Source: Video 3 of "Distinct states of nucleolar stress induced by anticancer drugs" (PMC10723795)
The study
The authors treat cultured human cells with a library of anticancer compounds and use imaging of nucleolar proteins, with biochemical assays, to ask whether and how the drugs affect the nucleolus, the nuclear site of ribosome production.

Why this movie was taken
To follow one drug live in a single cell. The cell is a human RPE1 cell (hTERT-immortalised, not cancer-derived) stably expressing eGFP-nucleolin; nucleolin is a protein of the granular component of the nucleolus. It is treated with 10 µM flavopiridol, an ATP-competitive inhibitor of many cyclin-dependent kinases (CDKs). Left panel: apparently eGFP-nucleolin fluorescence alone, in grey. Right panel: apparently the same fluorescence in green over phase contrast (the panels are not labelled). Spinning-disk time-lapse, 60x objective, from Z-stacks. The printed clock gives minutes after drug addition, from 0 to 198 min; the frame interval is not stated. Scale bar 10 µm. No untreated cell is shown in this movie.

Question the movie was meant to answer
Does the distribution of eGFP-nucleolin in the nucleus change after flavopiridol is added, and if so how and when?

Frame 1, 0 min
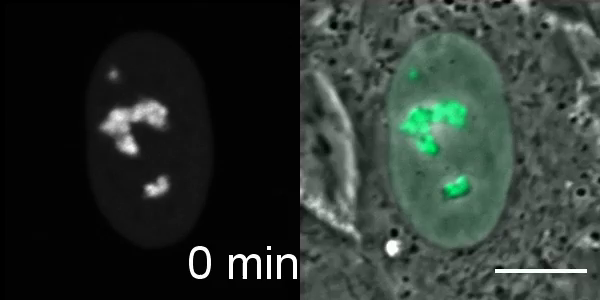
The nucleolus in this RPE1 cell is a ribosome factory with no membrane, held together by the work it does. RNA polymerase I transcribes ribosomal DNA at the border of the fibrillar centres, the new rRNA is first processed in the surrounding dense fibrillar component, and pre-ribosomes mature in the outer granular component. Nucleolin binds rRNA and exchanges with the nucleoplasm, so eGFP-nucleolin reports how well the granular component retains it, not rRNA output directly. In other work, CDK activity supports this assembly in interphase: CDK9 drives polymerase II elongation, and CDK inhibitors disturb rRNA processing and nucleolar structure. Flavopiridol hits several CDKs, so this movie tests whether the organisation depends on that activity, but cannot say which kinase matters.

At drug addition the cell is in interphase, with a smooth oval nucleus about 23 µm long. Nucleolin is concentrated in one large, multilobed nucleolus, a smaller compact one and a tiny focus, with only a faint, even nucleoplasmic pool. The irregular lobes, which match dense bodies in phase contrast, are typical of active nucleoli; the large one probably joins several rDNA clusters. Nothing yet suggests a drug response, and this frame serves as the cell's own baseline.

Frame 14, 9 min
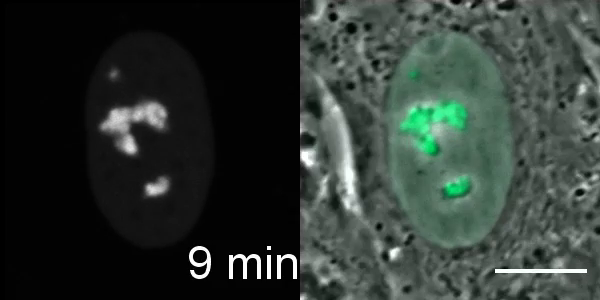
The nucleolus keeps its granular component intact through the first 9 minutes of flavopiridol. The large nucleolus retains its lobes and the connections between them, the smaller one and the tiny focus stay in place, and the nucleoplasmic nucleolin pool remains faint and even. Slight differences in the smaller body's outline and the focus's brightness are no larger than the variation between neighbouring time points.

This does not show that the kinases are still active. In other work, flavopiridol-type inhibitors reduce CDK9-dependent polymerase II phosphorylation within minutes, so the targets may already be partly blocked. Existing rRNA and pre-ribosomes probably still hold nucleolin in place, and the structure would loosen only as that material, or the phosphorylation supporting it, runs down. Slow drug entry would look the same.

Outside the nucleus, cytoplasmic granules shift and a nearby ruffled cell margin narrows and reshapes, so the cells remain motile; with no untreated cell, this cannot be attributed to the drug.

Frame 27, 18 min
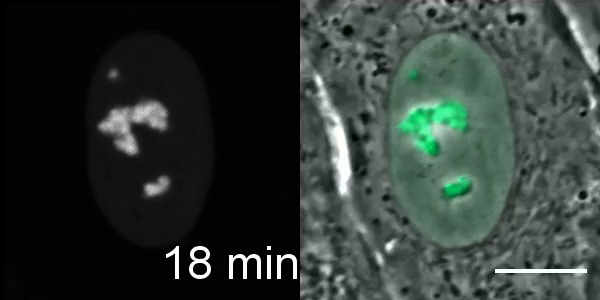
The nucleolus still holds its granular component together at 18 minutes. The large nucleolus keeps its lobes and the bridges between them, the smaller body and the tiny focus stay in place, and nucleolin shows no clear build-up in the nucleoplasm. Slight differences in the texture of the lobes are too small to count as a response.

Slow drug entry is now a less satisfying explanation, because small cell-permeable inhibitors usually reach their targets within minutes. More likely, any kinase block has yet to weaken the many RNA and protein contacts that retain nucleolin, though this movie does not measure kinase activity. The lobes have also not rounded up or shrunk, as nucleoli typically do in other work when polymerase I is selectively inhibited, but it may be too early for that change.

Cytoplasmic granules keep moving and the neighbouring cell margin narrows into a thin, thick-edged ridge, so the cytoplasm remains active while the nucleolus stays stable.

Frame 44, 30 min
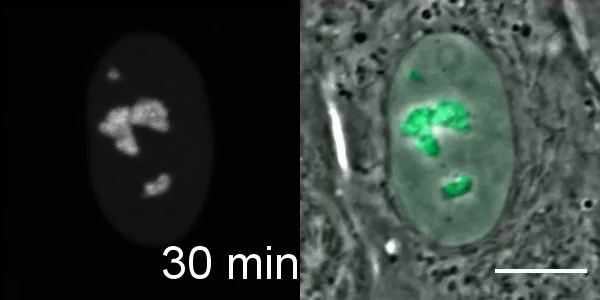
The nucleolus keeps its architecture at 30 minutes but is probably starting to let nucleolin go: the large body keeps its three lobes and the bridges joining them, and the smaller body and tiny focus remain in place, yet the lobes are dimmer and faintly mottled. Over the past 12 minutes the large nucleolus has lost about 8% of its nucleolin signal and the smaller one about 14%, while the nucleoplasmic pool has stayed level. Bleaching should dim both pools together, as both did slightly in the first 18 minutes, so it is now a poorer explanation than a small net loss from the nucleoli, although a focus change could contribute.

If CDKs are already blocked, half an hour of inhibition has not been enough to dismantle the nucleolus. Pre-ribosomal RNA and proteins made earlier probably still provide binding sites for nucleolin, and phosphorylated proteins may lose their phosphates only gradually. The smaller nucleolus perhaps empties faster because it has fewer such sites for its surface.

The phase-bright ridge at the neighbouring cell margin progressively shortens and thins, and granules keep moving, so the cytoplasm remains dynamic.

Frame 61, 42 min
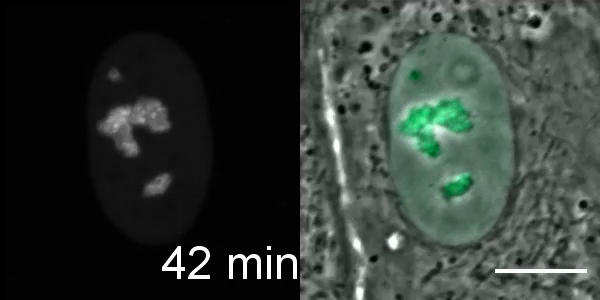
The granular component is probably beginning to lose its even packing, although the nucleolus has not come apart. Across these 12 minutes nucleolin in the large nucleolus becomes dimmer and less uniform, and by 42 minutes small bright grains stand out within paler lobes whose edges look more knobbly. The lower lobe has faded most, but the bridges hold, and the smaller body and tiny focus persist.

Nucleolin is also leaving the nucleoli on balance. The large nucleolus loses about 16% of its signal in this interval while the nucleoplasmic pool stays level, so the nucleolar share of nuclear nucleolin falls from about 47% to 43%. A pool that holds steady while the rest of the nucleus dims is probably being refilled. Bleaching alone would dim both and would not coarsen the texture, so the mottling at 30 minutes is more likely an early response than a focus change. Nucleolin may be losing binding sites as pre-rRNA processing falters, a guess this marker cannot test, and the lobes are not rounding up.

The neighbouring cell margin's ridge, earlier described as shortening, now extends into a long, thin, beaded line, so cell edges are still remodelling.

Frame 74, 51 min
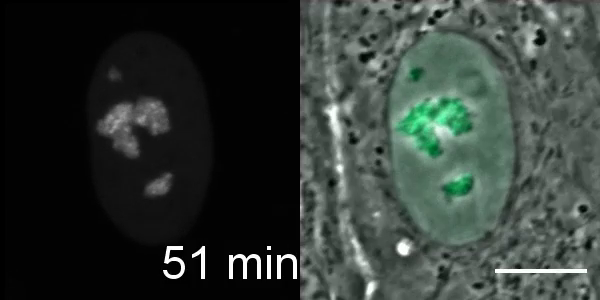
The granular component continues to loosen gradually, from a fairly even mass into a coarser, grainy one. By 51 minutes bright nucleolin grains and paler gaps run through all three lobes of the large nucleolus, its outline is more notched, and the bridge between its two upper lobes looks thinner, though still joined. The nucleolus also starts to swell outward slightly, from about 35.5 to 37.5 µm². The tiny focus has dimmed, while the smaller body stays compact. Because the graininess persists across successive time points, it supports a real structural response over focus drift.

The lobes are subdividing and spreading rather than contracting into a round, compact remnant, which argues against a simple polymerase I shutdown: in the same study, an RPE1 cell given the polymerase I inhibitor CX-5461 has visibly smaller, smoother nucleoli by about 50 minutes. A plausible reading is that CDK inhibition is weakening the contacts between rRNA processing units, so that nucleolin stays on smaller clusters of remaining pre-rRNA. The nucleoplasmic pool does not brighten, but it no longer dims while the nucleoli do, so reorganisation and slow release probably proceed together. The nucleus keeps its smooth oval shape and granules keep moving, so the cell is not visibly dying.

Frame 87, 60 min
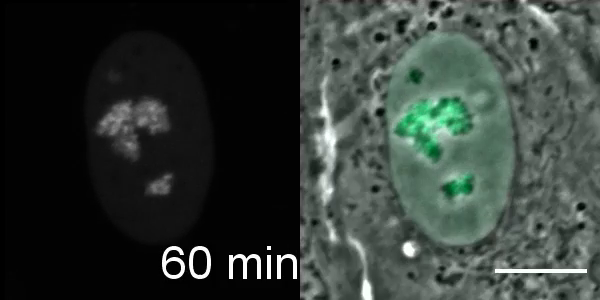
The granular component keeps loosening, and the smaller nucleolus, compact until now, joins in. By 60 minutes its outline is notched and its nucleolin is gathered into a few bright grains. The large nucleolus is more finely broken up and spreads to about 40 µm², from 34 µm² at the start, with its lower lobe dimmest, yet all three lobes stay connected. That separate nucleoli in one nucleus change in the same way suggests a shared, nucleus-wide cause rather than local damage.

The tiny focus has lost about three quarters of its nucleolin signal since the start, although a dense body remains there in phase contrast. The large nucleolus has lost only about a third, so bleaching cannot explain the difference. Nucleolin is probably leaving while other nucleolar material stays, and such a small body may simply have fewer binding sites to lose. The nucleoplasmic pool is no brighter, but it holds its level as the nucleoli fade, which fits slow release offset by bleaching.

The lobes have neither rounded nor shrunk, which still fits weakened rRNA processing better than selective polymerase I arrest. The nucleus stays smooth, and the neighbouring cell margin's ridge breaks into segments as it keeps remodelling.

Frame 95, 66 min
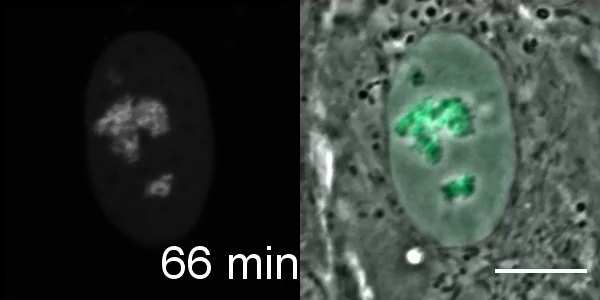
The granular component is opening into a finer meshwork, slowly and without a sudden break. By 66 minutes nucleolin in the large nucleolus lies in short strands and grains around paler gaps, most clearly in the lower lobe, while all three lobes remain joined and together spread to about 42 µm². The smaller nucleolus now has a paler centre with nucleolin around it. That centre is distinct only at 66 minutes, so a small focus change could contribute.

The gaps may be places where nucleolin has lost its pre-rRNA partners, or where fibrillar centres and their dense fibrillar shells, normally poorer in nucleolin, are being uncovered as the surrounding material thins. A fibrillar marker would be needed to tell these apart.

The tiny focus stays nearly empty of nucleolin but dense in phase contrast. The nucleoplasmic pool hardly changes over these six minutes, and the nucleolar signal falls only slightly, so spreading is the clearer change in this interval. The nucleus remains smooth, and granules keep moving.

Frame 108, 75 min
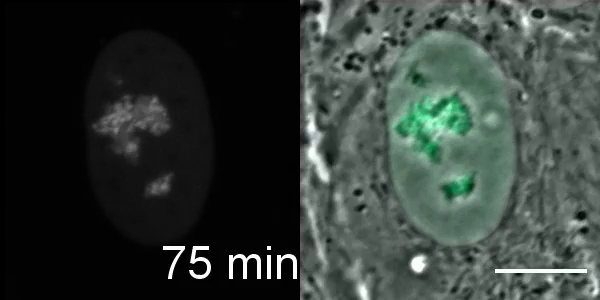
The granular component keeps breaking into smaller units while its nucleoli hold their places. By 75 minutes nucleolin in the large nucleolus forms separate beads and short strands, its two upper lobes have ragged edges, and the lower lobe is reduced mostly to a brighter knot with a dim connection above. The change is gradual, with no abrupt collapse.

The smaller nucleolus loses the pale centre noted at 66 minutes and is a grainy, slanted patch from 69 minutes on, so that centre was probably a passing rearrangement or focus effect, not a stable cavity.

Beads that stay clustered suggest that residual links, perhaps rDNA or remaining pre-rRNA, still tether units whose mutual cohesion has weakened. In the same study, a cell expressing eGFP-UBF, which marks rDNA, shows it opening into beaded strings under flavopiridol, so rDNA is a plausible tether, though nucleolin cannot show whether each bead here contains an rDNA unit. The beads spread only locally, but nucleolin itself continues to leak away: the nucleolar share of the nuclear signal drops a little further, to about 38%, while the nucleoplasm holds its level. The nucleus stays smooth and cytoplasmic granules keep moving.

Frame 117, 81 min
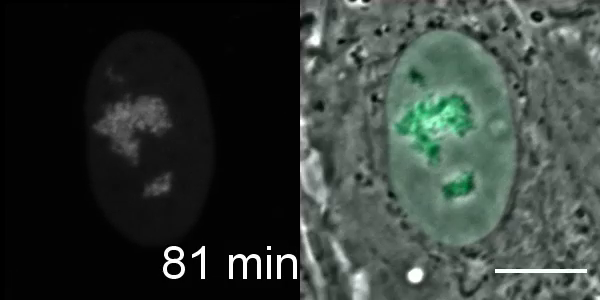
The granular component keeps its loosened, beaded state over these six minutes, and its units shift locally without scattering. By 81 minutes the large nucleolus has finer, more evenly spread nucleolin grains. Its lower lobe is again a continuous grainy wedge joined to the lobes above, so the knot with a dim connection noted at 75 minutes was a passing arrangement or focus effect, not a step toward detachment. The smaller nucleolus stays a ragged, slanted patch.

The tiny focus now shows a faint, short strand of nucleolin at its dense body, so its earlier loss of signal was not complete. This may be a thread of residual nucleolar material unfolding, or one tilting into focus.

Units that rearrange yet remain neighbours fit weakened cohesion with surviving tethers, though nucleolin alone cannot identify those tethers. The nucleoplasmic pool shows no clear rise, and the nucleus keeps its smooth oval shape. Nearby, the neighbouring cell margin widens into a fold and cytoplasmic granules move, so the cells remain active.

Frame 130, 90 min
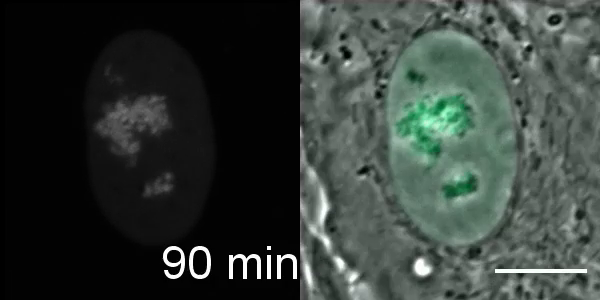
The granular component keeps coming apart into finer units, still slowly and in place. By 90 minutes nucleolin in the large nucleolus forms smaller, dimmer grains with a frayed edge, and the lower lobe's tip fades to a few faint specks while its upper part stays joined to the rest. The territory it occupies has grown to about 46 µm², a third more than at drug addition, so the nucleolus expands as it loosens. The smaller nucleolus stretches slightly and separates into a short row of beads.

The tiny focus keeps its faint nucleolin strand through all these time points, so a brief tilt into focus is now a weaker explanation; residual material probably remains there in extended form.

Two separate nucleoli becoming beaded together fits a continuing loss of cohesion between units that some scaffold, perhaps rDNA chromatin, keeps close. The large nucleolus loses nearly a tenth of its summed nucleolin signal in this interval while the nucleoplasm does not dim, so the fading grains reflect net loss as well as spreading, and bleaching alone cannot explain it. The nucleus stays smooth, while the neighbouring cell margin's fold draws out a thin, beaded process, so motility continues.

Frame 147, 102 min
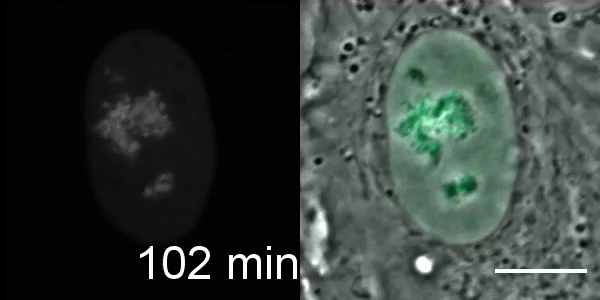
The granular component keeps separating into clusters, and the smaller nucleolus now shows that its dense material divides too, not only its nucleolin. In phase contrast this body is a single block until 93 minutes, narrows in the middle by 96, and by 102 is two dense clumps joined by a thin waist. Nucleolin there is paler between the end bead and the rest. Loss of nucleolin from an otherwise intact nucleolus is therefore a weaker explanation, although rotation of the body could exaggerate the waist.

The large nucleolus becomes more open and frayed at its upper edge, and the faint specks below its lower lobe are no longer distinct, yet its lobes stay connected and it has stopped spreading outward. Subunits probably still cohere locally while the links between them weaken. The tiny body remains dense with only faint nucleolin. The nucleolar share of nuclear nucleolin falls from about 35% to 33% while the nucleoplasm stays level, so slow release probably continues.

The neighbouring cell withdraws its thin process and its fold becomes a shorter ridge, while granules keep moving around the smooth nucleus.

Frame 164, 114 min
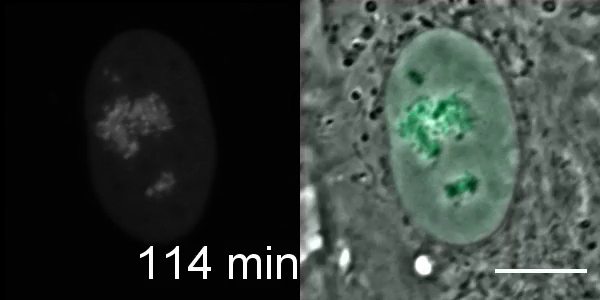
The granular component continues to fragment into finer units over these 12 minutes, but its pieces stay tethered. By 114 minutes nucleolin in the large nucleolus lies in small, separate grains with more pale space between them, especially in the upper lobe facing the nuclear centre, yet the three-lobed layout survives.

The smaller nucleolus has not split. Its waist thickens at 108 minutes and narrows again by 111 to 114, so the links between its ends are flexible, but the dense clump at its outer end stays compact and distinct throughout. That makes the division seen at 102 minutes a real rearrangement rather than a passing rotation. Its nucleolin still forms a ragged row of beads. The tiny body looks slimmer, with nucleolin in a couple of faint specks, one of them now lying beside the dense body rather than on it.

If falling pre-rRNA supply is removing the material that glues units together, slow thinning around a surviving scaffold is expected, though this marker cannot test that. The nucleolar share of nuclear nucleolin falls to about 30%, and the nucleoplasmic pool is very slightly brighter than at 102 minutes. The nucleus remains smooth while the neighbouring cell's ridge rounds into a broader lobe.

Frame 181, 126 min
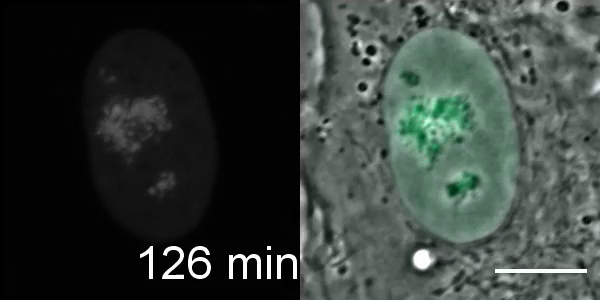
The granular component goes on thinning into separate grains, but at a slow pace that leaves the large nucleolus's overall layout intact. Its nucleolin beads are most distinct at 123 minutes and look softer at 126, a difference small enough to be focus. More persistent is the lower lobe, which tapers into a loose, speckled tip, while small dense grains with pale surroundings stand apart between the lobes in phase contrast from 120 minutes. Dense nucleolar material, not just nucleolin, is therefore spreading out, probably as units lose shared rRNA and protein contacts but remain tethered.

The smaller nucleolus keeps its two ends linked, and from 120 minutes a thin dense strand trails from it in phase contrast, so it too may be unravelling at its edge. The tiny body changes from a rod to a rounder, paler patch only at 126 minutes, perhaps by rotating. Nucleoplasmic nucleolin is a few per cent brighter than at 102 minutes even though total nuclear fluorescence has not grown, which fits slow release from the nucleoli, although so small a step could still be focus.

The nucleus stays smooth while a thread-like organelle, probably a mitochondrion, bends beside it and the neighbouring cell's lobe withdraws, so the cytoplasm remains active.

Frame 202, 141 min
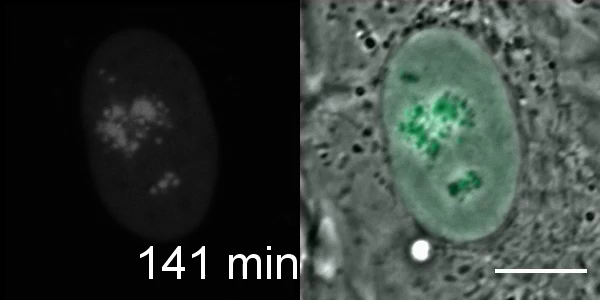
The granular component moves from a frayed mesh toward separate clusters of rounder beads. From 132 minutes nucleolin in the upper lobe nearer the nuclear centre gathers into a brighter core with small beads around it, and by 138 minutes two further cores are recognisable: an elongated one along the outer side of the large nucleolus and a smaller one in its other upper lobe. By 138 to 141 minutes a pale gap largely separates the upper lobes, and one bead stands apart beside the lower lobe. The bridge between the upper lobes, which had held until now, is therefore giving way, although the clusters stay neighbours.

Rounder beads probably reflect material that still coheres locally and relaxes into droplets once links to adjacent units weaken; a focus change could sharpen them but would less easily open a lasting gap. The smaller nucleolus likewise resolves into a few beads, while its dense ends remain linked.

The tiny body is a rod again from 129 minutes, so its rounder shape at 126 was transient. Nucleoplasmic nucleolin falls back slightly and shows no rise here. The nucleus stays smooth, and granules and the neighbouring cell margin keep moving.

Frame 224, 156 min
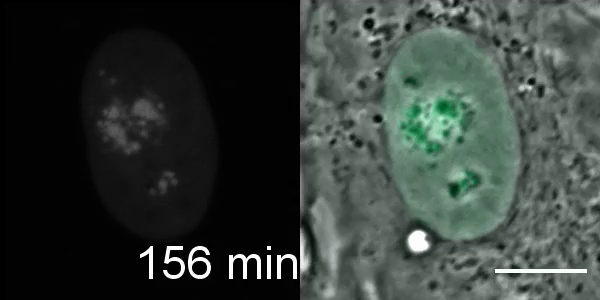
The granular component keeps its separate clusters over these 15 minutes and slowly opens further, with no sudden step. The bright core in the upper lobe nearer the nuclear centre persists at every time point, and the elongated core along the outer side stays too, so the gathering seen by 141 minutes was a lasting rearrangement. By 156 minutes the beads of the large nucleolus curve loosely around a pale interior, and its lower lobe is thinner and more broken. The single bead beside that lobe becomes less distinct, so it is not clear evidence of escape.

Cores that stay compact while their surroundings fragment suggest that some rRNA–protein material still coheres, probably with local tethers holding the other beads nearby; nucleolin cannot show whether the cores still make rRNA. The smaller nucleolus becomes slightly grainier and the link between its ends thins. Its outer, denser end holds only a faint nucleolin bead by 156 minutes, so dense material can outlast its nucleolin. The tiny body changes from a rod to a comma, perhaps by bending or rotating.

Nucleoplasmic nucleolin shows no clear rise. The nucleus stays smooth while the neighbouring cell margin lengthens into a tongue and granules keep moving.

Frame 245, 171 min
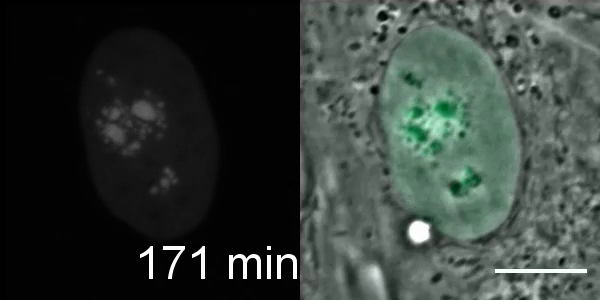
The cores of the granular component are now rounding up, rather than the nucleolus only fraying further. The core in the upper lobe nearer the nuclear centre smooths into an oval, and by 168 to 171 minutes the outer core loses its ragged, elongated shape and becomes more compact, with small satellite beads around both. Dense bodies in phase contrast match them, so nucleolar material itself is probably condensing. Droplet-like cohesion could round or merge nearby beads once links between units weaken, although no individual fusion can be followed. Rounding alone might suggest polymerase I arrest, but in the same study a cell given CX-5461 shrinks and rounds each nucleolus as a single body within an hour. Here rounding follows nearly two hours of fragmentation and leaves many satellites.

The smaller nucleolus becomes more clearly two-ended, with only a faint link between the ends, and the tiny body lengthens into a knobbly rod with two nucleolin specks. Nucleoplasmic nucleolin rises very slightly at most. The nucleus stays oval with a shallow dent at 171 minutes where a refractile sphere now presses close, while the neighbouring cell's tongue thins into narrow folds.

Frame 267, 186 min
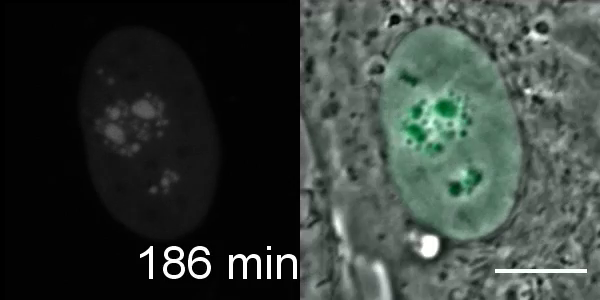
The nucleolus appears to be settling into a slower phase in which its fragments round up more than they spread. From 171 to 186 minutes the main nucleolin cores keep their positions and become slightly smoother. The satellites become more distinct round beads in a loose ring around a pale interior, both in fluorescence and as dense spots in phase contrast. Condensate-like material relaxing under surface tension would do this once its links to neighbours are lost, while residual tethers, possibly rDNA chromatin, would keep the beads from drifting away. Nucleolin cannot identify them.

The smaller nucleolus now has a round dense end about 1.3 µm across that is only faintly linked to the rest, and this densest end holds comparatively little nucleolin, as does the tiny rod with its two specks. Nucleolar components may therefore be separating from one another, though a second marker would be needed to show it.

Nucleoplasmic nucleolin brightens by about 4% in this interval while the nucleolar share falls to about 23%, which fits continuing slow release. The dent in the nucleus deepens at 180 and 183 minutes, where the refractile sphere presses against the envelope, and is nearly gone at 186, so the nucleus yields and recovers. Granules keep moving.

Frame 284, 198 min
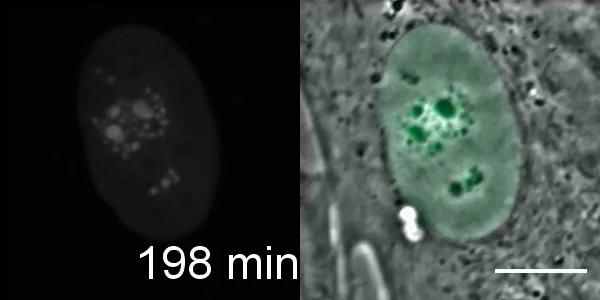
The granular component ends the movie as a dispersed but still clustered set of condensates, and over these 12 minutes it changes little. The main nucleolin cores stay compact, with the core nearest the lower lobe becoming rounder, and the satellite beads keep their loose ring. The smaller nucleolus now resolves into a short row of dense beads from 192 minutes, matched by nucleolin, so its units are separating but probably remain tethered. The tiny rod becomes knobbly and paler.

Across the movie, loosening became convincing by about 42 to 51 minutes, and rounding followed much later. That delay fits gradual loss of pre-rRNA or of phosphorylated proteins after CDK inhibition, although neither was measured and there is no untreated cell.

Nucleoplasmic nucleolin barely rises in this interval, but over the whole movie its share has grown steadily: nucleoli held nearly half of the nuclear nucleolin signal at drug addition and hold about a fifth now, while the nucleoplasm has not dimmed. The nuclear edge dips again beside the refractile body, deeply at 189 minutes and slightly at 198, so this denting recurs; the nucleus otherwise stays intact, without visible signs of cell death.

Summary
The nucleolus is held together without a membrane by rRNA synthesis and processing, and its granular component retains nucleolin through RNA and protein contacts. In this RPE1 cell, nucleolin begins concentrated in a large lobed nucleolus, a smaller one and a tiny focus. Their structure changes little until about 30 minutes after flavopiridol. Between 42 and 51 minutes the lobes become grainy; by 81 minutes they form a ragged mesh, and the large nucleolus spreads from 34 to about 46 µm² by 90 minutes. Bead clusters separated by pale gaps, with the first compact cores, are present by 138 to 141 minutes. The cores round up by about 168 minutes and persist with satellite beads to 198 minutes.

Nucleolin also leaves the nucleoli steadily from about 30 minutes. Their share of the nuclear signal falls from nearly half to about a fifth, while the nucleoplasm does not dim although the nucleus as a whole loses about a quarter of its fluorescence. Bleaching alone should dim both pools, so nucleolin was probably released slowly. The beads stay clustered, perhaps tethered by rDNA: in the study's eGFP-UBF movie with the same drug, rDNA-bound UBF opens into beaded strings. The likely cause is failing rRNA production or processing, or lost phosphorylation; neither was measured here. In other work, CDK9 inhibition depletes nucleolar snoRNAs and causes pre-rRNA processing defects that disintegrate nucleoli (PMC8293466). The nucleus stays intact.

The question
Yes, the distribution changes: compact, lobed nucleoli become scattered nucleolin beads and rounded cores, and the nucleoplasmic share of nucleolin rises. The 0-minute frame is the baseline; 51 minutes shows clear graininess, 81 minutes fraying, 141 minutes separate clusters and 198 minutes the final rounded state. The response is gradual, begins around 30 to 50 minutes and affects all nucleoli in this nucleus. It differs from the study's CX-5461 movie, in which polymerase I inhibition shrinks and rounds each nucleolus as one body within an hour.

The movie answers clearly that the structure disperses and roughly when. It answers only partly how much nucleolin is released: the absolute nucleoplasmic rise is only about 4% overall, and its true size depends on how much signal was bleached. It cannot establish the responsible CDK or, without an untreated cell, prove that the drug is the cause, although similar dispersal of NPM1 in another flavopiridol-treated cell supports it.

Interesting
1. Dense nucleolar bodies lose nucleolin unequally. The tiny body loses about three quarters of its signal by 60 minutes, when the large nucleolus has lost a third, and one end of the smaller nucleolus becomes a round, phase-dense but nucleolin-poor ball (156, 198 minutes), so components may separate. Confidence: moderate. Test: image nucleolin with NPM1, fibrillarin and UBF during treatment.

2. Fragmentation precedes rounding, and expansion precedes both. Irregular beads at 81 to 141 minutes become smooth cores with small satellites by 198 minutes, perhaps because RNA loss lets the remaining material relax like a liquid, or because small beads merge. Confidence: high for the sequence, low for the cause. In the study's washout movie, a cell treated for 5 hours re-forms nucleoli over the following hours, so the scattered state is reversible. Test: label new rRNA with 5-ethynyluridine, track rDNA live and measure bead FRAP during treatment and washout.

3. Nucleolin-poor patches in the nucleoplasm are faint at the start and become about twice as distinct by 198 minutes, without a clear change in number. They could be nuclear speckles, which enlarge and round up when transcription is inhibited in other work (PMC9221825), or simply stand out more as nucleoplasmic nucleolin accumulates around them. Confidence: low. Test: co-image SRRM2 or SON, with a vehicle control and a CDK9-selective inhibitor.

